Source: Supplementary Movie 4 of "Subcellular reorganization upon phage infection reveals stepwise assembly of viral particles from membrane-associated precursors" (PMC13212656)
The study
The authors use electron cryo tomography and fluorescence microscopy to examine how Bacillus subtilis cells are reorganized during infection by phage SPP1, and where in the cell the viral particles are assembled.

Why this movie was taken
It follows the SPP1 portal protein gp6, which sits at one vertex of the viral capsid, in living cells. The bacteria produce gp6 fused to the fluorescent protein mCitrine (green). They were infected with SPP1lacO64gp6-, a phage that does not make gp6 itself, so the bacterial fusion is the only source of portal protein. Cells were infected for about 23 min at 37 °C, placed on an agarose pad and filmed by TIRF microscopy, which favours signal close to the coverslip-facing cell surface. Single panel, green channel only; phage DNA, labelled with LacI-mCherry in the same experiment, is not shown here. One image every 2 s for 1 min (31 frames). No scale bar or clock is printed. A companion movie shows non-infected cells.

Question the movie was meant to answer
How is gp6-mCitrine distributed in infected cells at this stage, and how does its signal behave over one minute?

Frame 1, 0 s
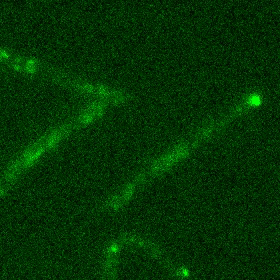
These are chained rods of Bacillus subtilis, turned by phage SPP1 into sites of virus production. The portal protein gp6 forms a ring at one capsid vertex. In SPP1 and related phages, the portal is built into a procapsid as scaffold and major capsid protein co-assemble, and the packaging motor then drives DNA in through it. Because this phage makes no gp6, the host's gp6-mCitrine is the only portal available, so its location can report where portals are used. The movie tests whether that pool is spread or concentrated after about 23 min, late enough for phage structural proteins to be made, and whether any concentrations persist over a minute.

At this moment gp6 appears to be in two states. Much of it lies as weak, diffuse signal with broad patches along the cells, consistent with free or loosely distributed subunits, although TIRF also brightens regions nearer the coverslip. Elsewhere it is concentrated: an intense compact focus sits at one chain's end, weaker foci occur in the lower cells, and several small clusters lie in the upper chain. These may be portals gathered in assembling capsids, but the fusion could also aggregate, especially at a pole. Without the DNA channel, neither infection of each cell nor association with phage DNA can be judged.

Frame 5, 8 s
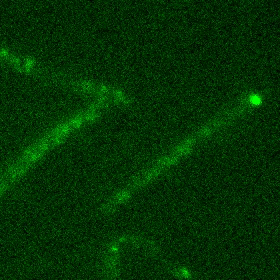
The two gp6 pools now separate by mobility. In the long chains, the dispersed gp6-mCitrine redistributes between successive 2 s images: patches fade and re-form elsewhere along the cells, and a dim stretch between two patches at the start is filled by 8 s. This fits mobile gp6 moving through the cytoplasm and in and out of the thin layer TIRF excites. Free subunits should even out within seconds, so the transient patches may include larger, slower oligomers, though photon noise or slight cell movement could contribute. Fixed contact with the coverslip alone would not explain such changes, which weakens that explanation from the first note.

The concentrated gp6 stays put. The intense focus at the chain end holds its place, though its core saturates the display and cannot show gain or loss; the two lower foci remain with some flicker, and the upper-chain clusters persist with only small shifts. That gp6 is probably held in large, confined assemblies, but immobility alone cannot distinguish procapsids from aggregates.

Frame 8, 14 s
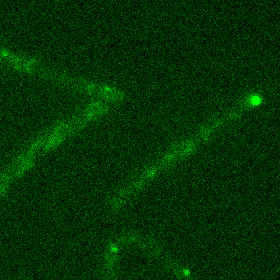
Dispersed gp6 keeps rearranging without collecting into a new lasting focus. In the long chain beside the upper one, a nearly continuous band at 8 s is uneven by 14 s, with broad patches separated by dimmer stretches; a compact spot near its tip at 12 s has softened 2 s later. In the opposite chain, the patch near the end away from the bright focus is gone by 10 s. Such brief concentrations probably reflect mobile gp6 moving along the cell or in and out of the TIRF layer. SPP1 gp6 is known to form rings of 13 subunits outside capsids, so slowly diffusing rings or small groups of them could contribute, but individual rings cannot be recognised here.

The chain-end focus and two lower foci remain in place, consistent with confinement. My earlier grouping of all upper-chain clusters with these foci was too broad: the signal at the frame edge persists, but its neighbour spreads and dims, suggesting looser or moving material.

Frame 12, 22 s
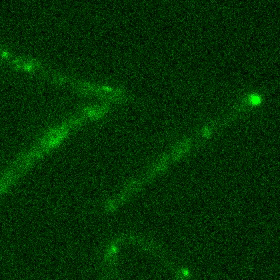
Some gp6 in the chains now behaves between the two earlier classes, moving yet staying in or returning to the same regions. In the chain beside the upper one, a broad mid-chain patch shifts and changes shape but stays near one place and is stronger at 20 and 22 s. In the upper chain, the cluster next to the frame-edge focus tightens again by 20 s, so my reading that it was dispersing was premature; the spot near the tip also fades and recovers in place. Loosely confined oligomers or small portal-containing assemblies could do this, though local closeness to the coverslip could also favour fixed regions.

In the opposite chain, most gp6 remains mobile: two patches brighten at 18 s, then break up and dim by 22 s. One compact spot there, about a third of the chain's length from the bright end focus, behaves differently. It has kept its place while the patches around it changed, and it stands out clearly at 20 and 22 s, so it is probably a small confined assembly. The chain-end focus and two lower foci hold position, so their confinement now spans 22 s.

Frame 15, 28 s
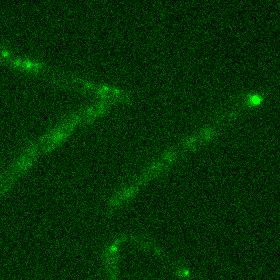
The loosely confined gp6 is loosening further, while a second concentration appears along the same chain. Beside the upper chain, the mid-chain patch stays strong to 24 s, then weakens and stretches along the cell by 28 s, still centred near its earlier place. Another broad patch becomes clearer farther from the tip at 26 s and is still there at 28 s. Gp6 may be exchanging between these regions, but movement into or out of the TIRF layer could also produce the pattern, so transfer is not shown. Seconds-long persistence with gradual spreading fits slow oligomers or a crowded cytoplasm better than freely diffusing subunits.

In the upper chain, the cluster beside the frame-edge focus holds its region but resolves into a short row of spots by 28 s, perhaps several small assemblies kept near one another. The opposite chain keeps reshuffling its patches around the compact spot, which brightens at 26 s without moving. The chain-end focus and both lower foci remain in place. The lower two flicker with no net gain or loss; the end focus is too bright in this display to judge.

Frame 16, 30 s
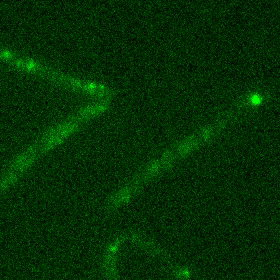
The cells themselves appear to move here, carrying gp6 with them. Where the upper chain meets the chain beside it, three spots shift together by nearly a cell width toward the frame edge within 2 s, keeping their order and roughly their spacing, while faint signal beyond them disappears. That shared displacement fits movement of the cell end, with gp6 held inside, better than three assemblies migrating independently. The rest of the upper arm does not retreat: the cluster near the frame edge shifts slightly the other way, and the dim stretch between brightens about twofold, so this arm has probably changed its bend and settled closer to the coverslip. The two arms now look joined around a curved end, so they may be one bent chain rather than two. The cause is unclear, and earlier changes near this tip may partly reflect such movement.

Elsewhere, gp6 follows its earlier pattern. The mid-chain patch and its neighbour remain, patches in the opposite chain reshuffle around its compact spot, and the row beside the frame-edge focus persists with one spot dominant. The chain-end focus stays fixed, and both lower foci persist, showing that the whole field did not shift.

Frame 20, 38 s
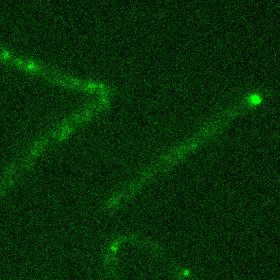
The dispersed gp6 now mixes differently in the two chains, while the concentrated gp6 stays confined. In the opposite chain, separate patches blend by 38 s into a smoother band reaching almost to the end focus, and the compact spot barely stands out from it. Gp6 there is evidently mobile enough to even out within seconds, although a change in the cell's contact within the TIRF layer could add to this. The end focus keeps its place and size.

In the bent chain, the mid-chain patch tightens at 34 s and persists to 38 s, as a dim gap reopens beside it. Because that gap fills and shifts, it is unlikely to be simply a septum; slow oligomers or crowded cytoplasm remain plausible. Gp6 signal now runs around the bend, supporting one bent chain. The spots beside the bend stay where the cell movement left them and remain distinguishable at 38 s, so they are probably small assemblies held in place within the cell.

The row beside the frame-edge focus is still there, dominated by one spot. The lower-left focus elongates at 32–34 s, then looks compact again, which suggests local rearrangement within a confined group.

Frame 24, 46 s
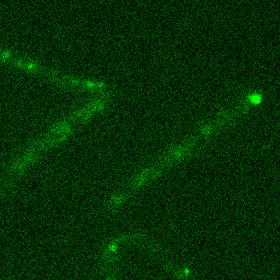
Gp6 in the opposite chain separates again, so its even spread at 38 s was temporary. The smooth band breaks up from about 42 s, leaving four patches divided by dimmer stretches at 46 s. The patch nearest the end focus is the compact spot that has kept its place since the start, and its neighbour stays near one place from 42 s, so this chain holds some confined gp6 as well as a freely mixing pool. Oligomers may linger between crowded regions, although septa or uneven contact with the TIRF layer could add to the pattern.

In the bent chain, the mid-chain patch persists while the gap beside it largely fills. Gp6 signal around the bend fades by 44–46 s, leaving it open whether this is one chain or two touching ends. Two spots beside the bend hold their positions from 40 to 46 s, as small confined assemblies would.

The chain-end focus, both lower foci and the upper-chain cluster remain confined, with no visible exchange with the dispersed pool.

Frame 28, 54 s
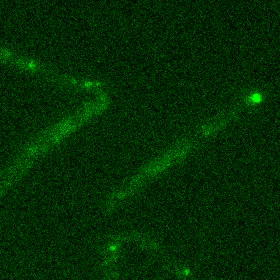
Dispersed gp6 mixes along both chains again, and most of the patchwork seen at 46 s turns out to be short-lived. In the opposite chain, three of the four patches blur together by 48 s while the compact spot stays apart, and by 54 s gp6 forms a long band and a shorter stretch toward the end focus that contains this spot, separated by a dim gap. Most of the earlier divisions are therefore unlikely to be septa. This gap is different: it has kept returning at the same place beside the spot, so a septum or another fixed boundary is possible there. In the bent chain, the brightest mid-chain gp6 shifts away from the bend at 48–50 s, then back toward it at 52 s, while the signal becomes more continuous. This back-and-forth fits random movement of mobile gp6 better than directed transport or steady recruitment.

Gp6 signal curves around the bend again at 54 s, but continuous cytoplasm is still unproven. The two spots beside it persist but creep together along the arm by about a fifth of a cell width, so this cell end is probably still moving slowly. The frame-edge focus becomes dimmer and more diffuse while its neighbour remains compact. The chain-end and lower foci stay in place.

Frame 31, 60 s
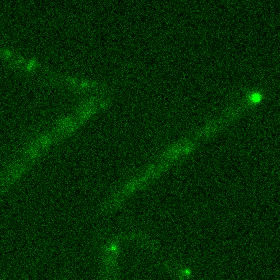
The minute ends with gp6 still in two pools: one that keeps rearranging and one that stays confined. In the opposite chain, the dim gap beside the compact spot remains through 60 s, so a septum or other boundary there is not excluded. The strongest dispersed concentration lies nearer the end focus at 58–60 s than at 56 s, but this pattern is almost wholly renewed every 2 s, so it cannot be read as one body of gp6 travelling there. In the bent chain, gp6 signal at the bend fades by 56 s and the band breaks into patches by 60 s, so continuity stays unproven.

The frame-edge focus sharpens at 56–58 s, then is weak again at 60 s; its neighbour persists but dims, and the spots beside the bend weaken. Because the whole upper arm fades together, this arm may be lifting out of the TIRF layer, with bleaching adding to the loss.

The chain-end and lower foci have held position throughout, and the lower two stay nearly as bright while the opposite chain's dispersed gp6 has fallen by about a fifth, roughly as bleaching would give. In the companion movie of non-infected cells, small gp6 foci change place between images and none is comparably bright and fixed. The fixed foci therefore probably depend on infection. This fits gp6 held in procapsid clusters beside a pool of unincorporated portals, but aggregates formed during infection remain possible.

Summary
SPP1 needs the portal protein gp6 at one capsid vertex, and here the bacteria supply all of it as gp6-mCitrine. From 0 s, gp6 occupies two pools. Confined gp6 forms an intense focus at one chain's end, two weaker foci in the lower cells, a faint compact spot in the opposite chain and clusters in the upper chain. The first four hold position through 60 s; the lower two flicker but keep nearly their brightness, while the end focus saturates the display, so its gain or loss cannot be read. The upper clusters spread and tighten locally but keep their regions. Dispersed gp6 rearranges between 2 s frames. In the opposite chain it blends by 38 s, separates by 46 s and blends again by 54 s, so most divisions were not septa; one dim gap beside the compact spot keeps its place and could be. At 30 s the tip of the upper chain shifts, carrying its gp6 spots along. The confined pool probably contains assembling capsids and the mobile pool unused portals or oligomers. This is inference, since neither capsids nor DNA are visible.

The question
Largely answered. Gp6-mCitrine is both dispersed along the cells and concentrated in a few foci (0 s). The chain-end and two lower foci recur in place at 0, 14, 30, 46 and 60 s, while dispersed gp6 changes pattern between those frames. In the companion movie of non-infected cells, gp6 forms small foci that change place between images, and none is comparably bright and fixed, so fixed foci probably depend on infection. The authors' legend agrees, describing most gp6 as recruited to immobile foci outside the viral DNA compartment. This movie alone does not show that location, the share of gp6 in foci, or that foci are procapsids; infection-induced aggregation remains possible. Behaviour of the upper clusters is less certain because the cell moves. TIRF also misses gp6 deeper in the cell.

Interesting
First, dispersed gp6 is dim in the lower cells with foci, and beside the chain-end focus it is about two thirds as bright as farther along the chain. Assemblies may deplete the free pool, but uneven expression or coverslip contact could explain it. Confidence is low. Whole-cell 3D imaging could compare focal and dispersed gp6, and phages lacking scaffold or major capsid protein would show whether foci require procapsid assembly.

Second, the dispersed pool has two tempos. In the opposite chain its pattern is almost wholly renewed within 2 s, much as in non-infected cells, whereas patches in the bent chain keep some memory for about 10 s. In B. subtilis, even a megadalton enzyme capsid diffuses at about 0.4 µm²/s (PMC8414670), so rapid renewal does not exclude gp6 rings, and the slower patches may be larger assemblies, crowding or cell movement. I am fairly sure of the difference, much less of its cause. Single-particle tracking, FRAP and free mCitrine in infected cells would test this.

Third, the upper chain's tip moves about a cell width at 30 s, stays displaced and then creeps farther the same way, by nearly half a cell width by 60 s. The middle of that arm brightens about twofold at the jump, then fades, so it probably moved nearer the coverslip and partly away again. Its gp6 remains visible, so lysis is not indicated; settling on the agarose or mechanical relaxation is possible. Movement is likely, its cause unknown. Phase-contrast imaging with a membrane dye, in infected and non-infected chains, could distinguish these.

